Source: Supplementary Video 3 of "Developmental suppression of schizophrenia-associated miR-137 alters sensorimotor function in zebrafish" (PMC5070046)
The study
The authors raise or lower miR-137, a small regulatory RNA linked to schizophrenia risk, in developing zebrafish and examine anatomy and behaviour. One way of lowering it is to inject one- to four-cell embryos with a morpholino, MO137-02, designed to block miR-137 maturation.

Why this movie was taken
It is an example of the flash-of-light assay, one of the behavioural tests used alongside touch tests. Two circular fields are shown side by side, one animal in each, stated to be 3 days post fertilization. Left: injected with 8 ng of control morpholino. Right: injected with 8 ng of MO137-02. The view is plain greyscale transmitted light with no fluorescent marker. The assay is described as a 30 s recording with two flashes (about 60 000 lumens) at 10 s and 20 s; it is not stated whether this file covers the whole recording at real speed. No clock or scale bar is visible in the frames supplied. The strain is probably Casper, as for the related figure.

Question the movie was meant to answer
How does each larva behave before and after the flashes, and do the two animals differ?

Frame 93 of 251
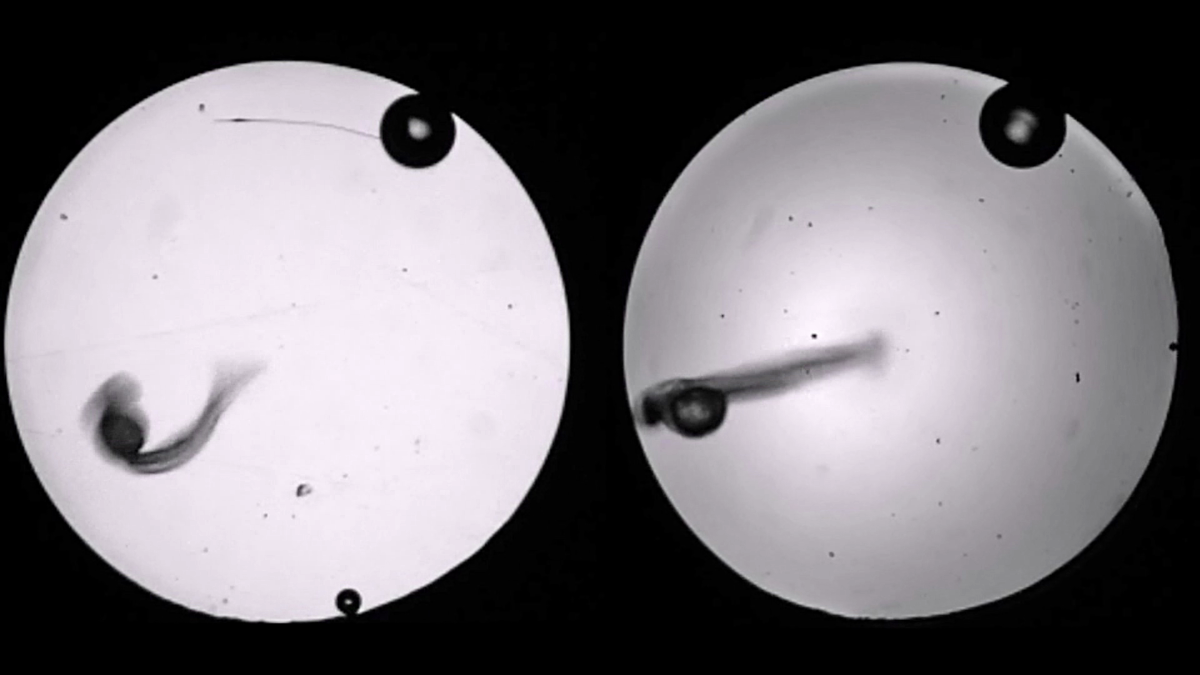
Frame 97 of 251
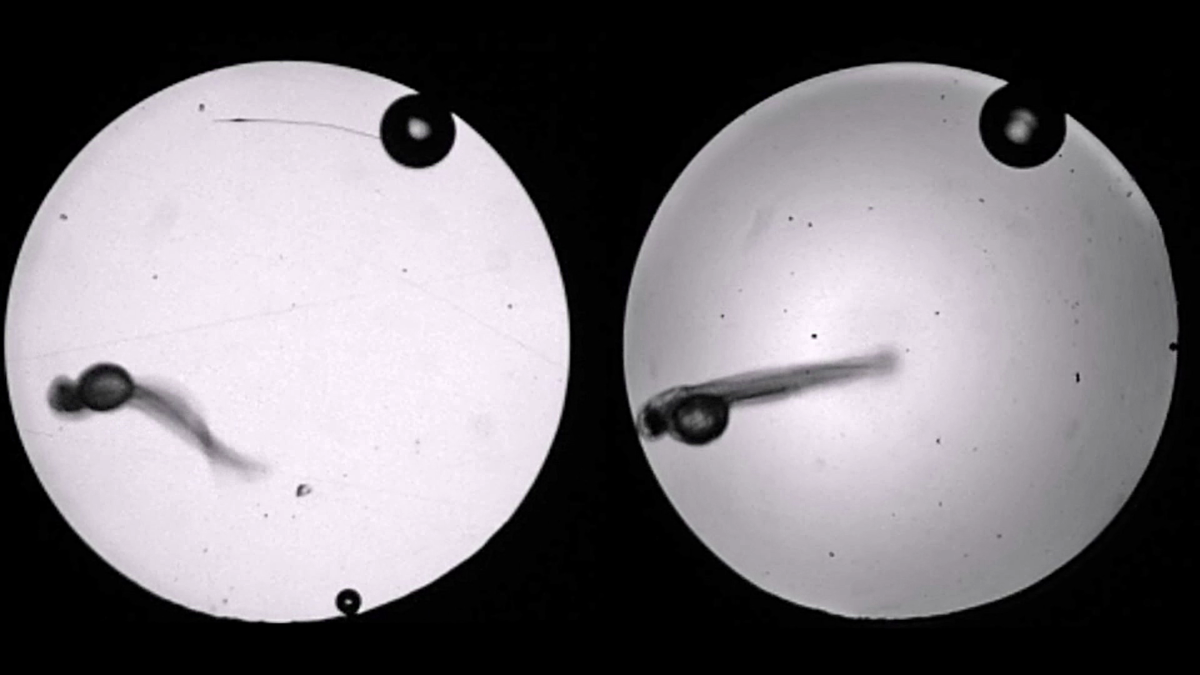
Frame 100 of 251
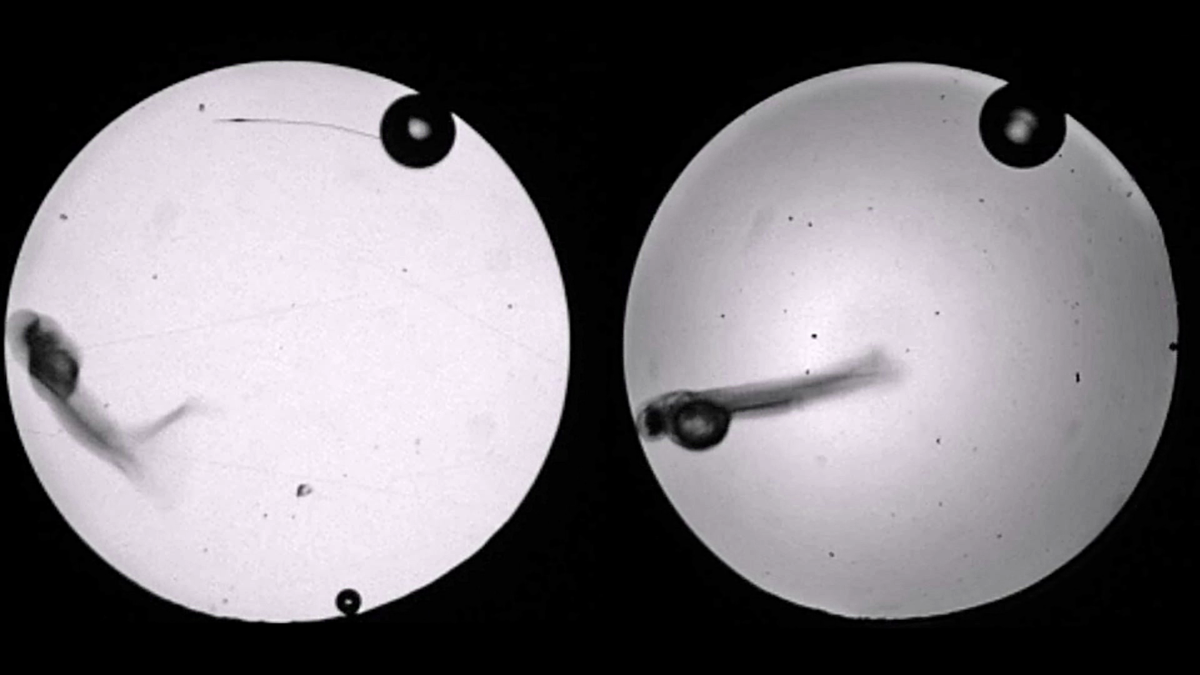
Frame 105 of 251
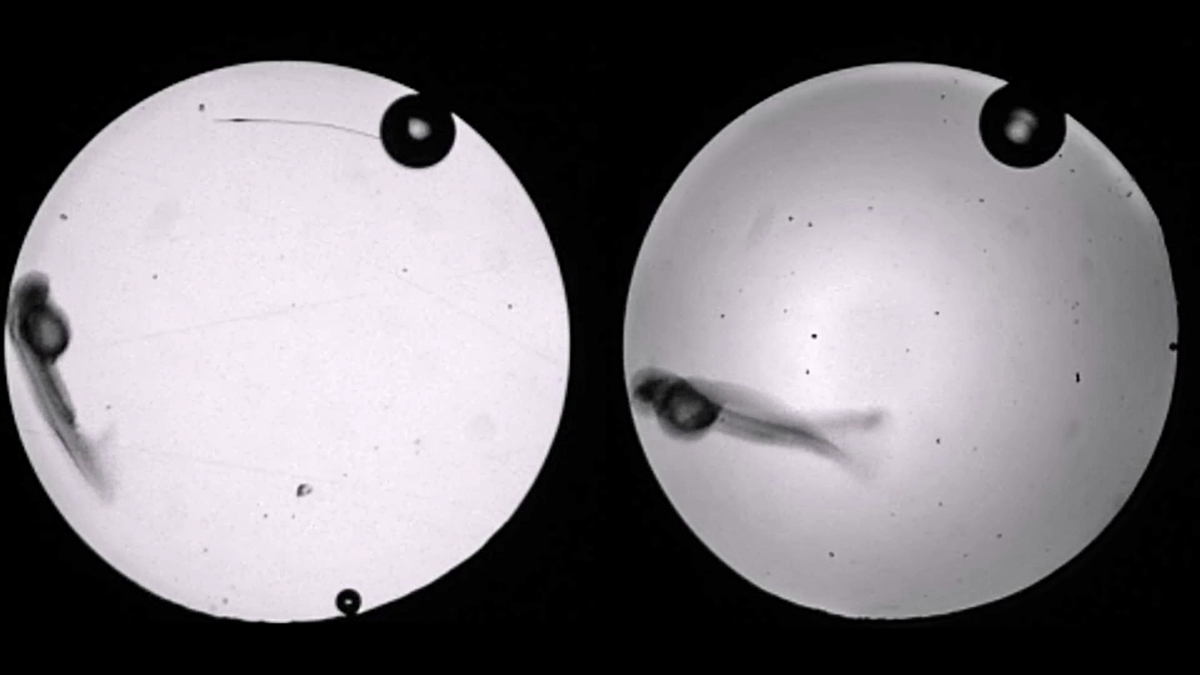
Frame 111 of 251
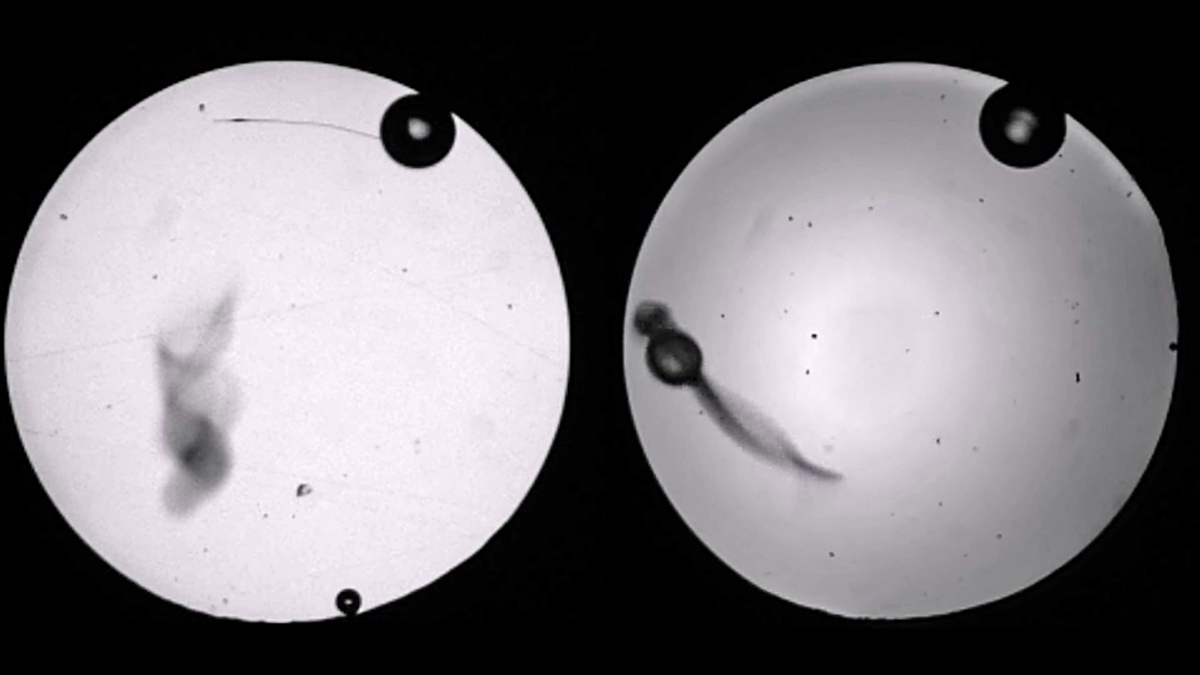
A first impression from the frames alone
The control's pauses lengthen step by step, roughly doubling, while its bout lengths show no trend. Seen, using the bout limits in the notes: pauses at 106-108, 127-131, 137-148 and 162-184 last about 3, 5, 12 and 23 frames. The last pause, from 212, lasts at least 40. The swims between them last about 14, 18, 5, 13 and 27 frames, with no steady decline. Inference: the drive that starts bouts may decay after the flash while a separate process sets how long each bout lasts. The later bouts, which the notes called possibly spontaneous, could then be the tail of one light-evoked arousal episode. Five ordered pauses in one fish, noticed afterwards, with the last one cut off and one boundary uncertain, make this only a lead.

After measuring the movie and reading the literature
One control fish's rests lengthen between swims
In one control zebrafish larva, five rests in a row came out longer each time after a marked light flash, but this was seen in only one of the two fish in the file, always against the chamber wall, and is probably just an active spell running down.

No test of the proposed cause is possible here. There is one control fish, no trial without a flash, and no recorded flash time. What follows is a count from one animal.

That larva lies still for at least 90 frames, swims in five bursts and stops. Scoring movement as pixels changed between frames, its rests last about 1-2, 3-8, 9-14, 23 and at least 40 frames. All five are in rising order at every cut-off of 1,500 pixels or more. Bout lengths, about 16, 18, 7, 13 and 25 frames, show no steady trend. So the observation is there, but softer than stated. Ratios vary with the cut-off. At finer cut-offs the first two rests vanish and small twitches break the fourth, so the order is lost.

Several results go against a wider claim. The neighbouring morpholino fish makes one nearly unbroken swim, then stays still: 0 of 1 repeats. The two touch movies cannot be scored. All five rests are against the wall, with the dark yolk or head region 25-29 pixels from it. Most swimming is also near the wall (67 of 77 moving frames within 75 pixels), so contact alone does not explain the stops, but it may help shape them.

The clock is also doubtful. The flash frames look like a software effect: frames 59 and 61 are the same picture, and frame 59 is fitted by a zoom blur of frame 58 about each panel's own centre better than by brightening, enlargement or even blur. Addition in editing is inferred. Playback speed is unknown.

My best reading, at about 0.5, is ordinary: an active spell, probably evoked, fades to rest and its gaps widen. The paper itself describes a swim followed by a refractory period, and embryos show a brief burst then stillness. Chance order is the main rival, about 0.27: five rests would rise by luck once in 120, four complete ones once in 24, before allowing for the pattern being noticed afterwards.

A decaying start-signal separate from a bout-length signal is untested. Five bouts without a trend cannot show independence. Optomotor work separates bout initiation from bout speed, and planarian rests shorten after a brief cue while movement within bouts is unchanged, so the idea is plausible but not fresh.

The source paper plots only percent responders; Figure 2 and the supplement text add no flash timing. What is left as new is the order of five rests in one fish.

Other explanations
1) Chance order of variable rests, about 0.27. For: four complete rests, one fish, noticed afterwards; absent in the other fish. Against: same order at every cut-off >=1,500 px.
2) Wall contact shapes the stops, about 0.15 as main cause and likely a contributor. For: in 5 of 5 rests the body touches the wall to within 5 px and the dark yolk/head centre is 25-29 px from it; every bout ends at the wall. Against: the fish also swims close to the wall (67 of 77 moving frames have that centre within 75 px, many within 30 px), so wall contact alone does not explain stopping, and it does not predict lengthening.
3) Scoring choice, about 0.08. For: order lost at 300-700 px, which is the finer scoring the first reader named as a refutation. Against: frames 106-108 and 128-131 look nearly still, and the lost order comes from twitches, not swims.
4) Editing: repeated frames (38, 63, 113, probably 88) and an added flash effect affect timing but do not create the rests. Playback rate unknown.

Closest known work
Nearest: PMC12338983 (opened, passages): a flash gives embryos a brief spike of movement, then none. Same: an evoked episode that ends in quiet. Differs: averaged tail contractions in embryos, not rests between swims at 3 days. What is left as new is only the rising order of rests in one larva.
PMC5070046 (opened): same assay, swim then refractory period; no rest analysis.
PMC5792435 (opened, passages): peaked time course of embryo photomotor activity; total activity only.
PMC9998047 (opened, passages): optomotor swimming; different mechanisms for bout initiation and bout speed, and speed and duration may not be independent; continuous visual motion, not a flash.
PMC13291662 (opened, passages): in planarians a brief mechanical cue shortens rests without altering movement within bouts, and rests lengthen later; day-long scale.
PMC4351627 (opened, passages): responses of larvae to water motion; no rest series in the passages.
PMC5267475 (title and abstract only): swim pattern changes after loss of light.

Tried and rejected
Repeated frames as the cause of the rests: rejected. Exact doubling: rejected, depends on cut-off. Repeat in the morpholino fish: absent. Repeat in touch movies: untestable. Wall contact alone as the cause: not enough, since most swimming is also near the wall, but not excluded as a contributor. Time since flash as the clock: rejected, the flash looks added in editing. Nine literature searches on flash, photomotor response, arousal, bout start and stress turned up no title or abstract reporting rests that lengthen after a flash in larval zebrafish; that is a limited search.

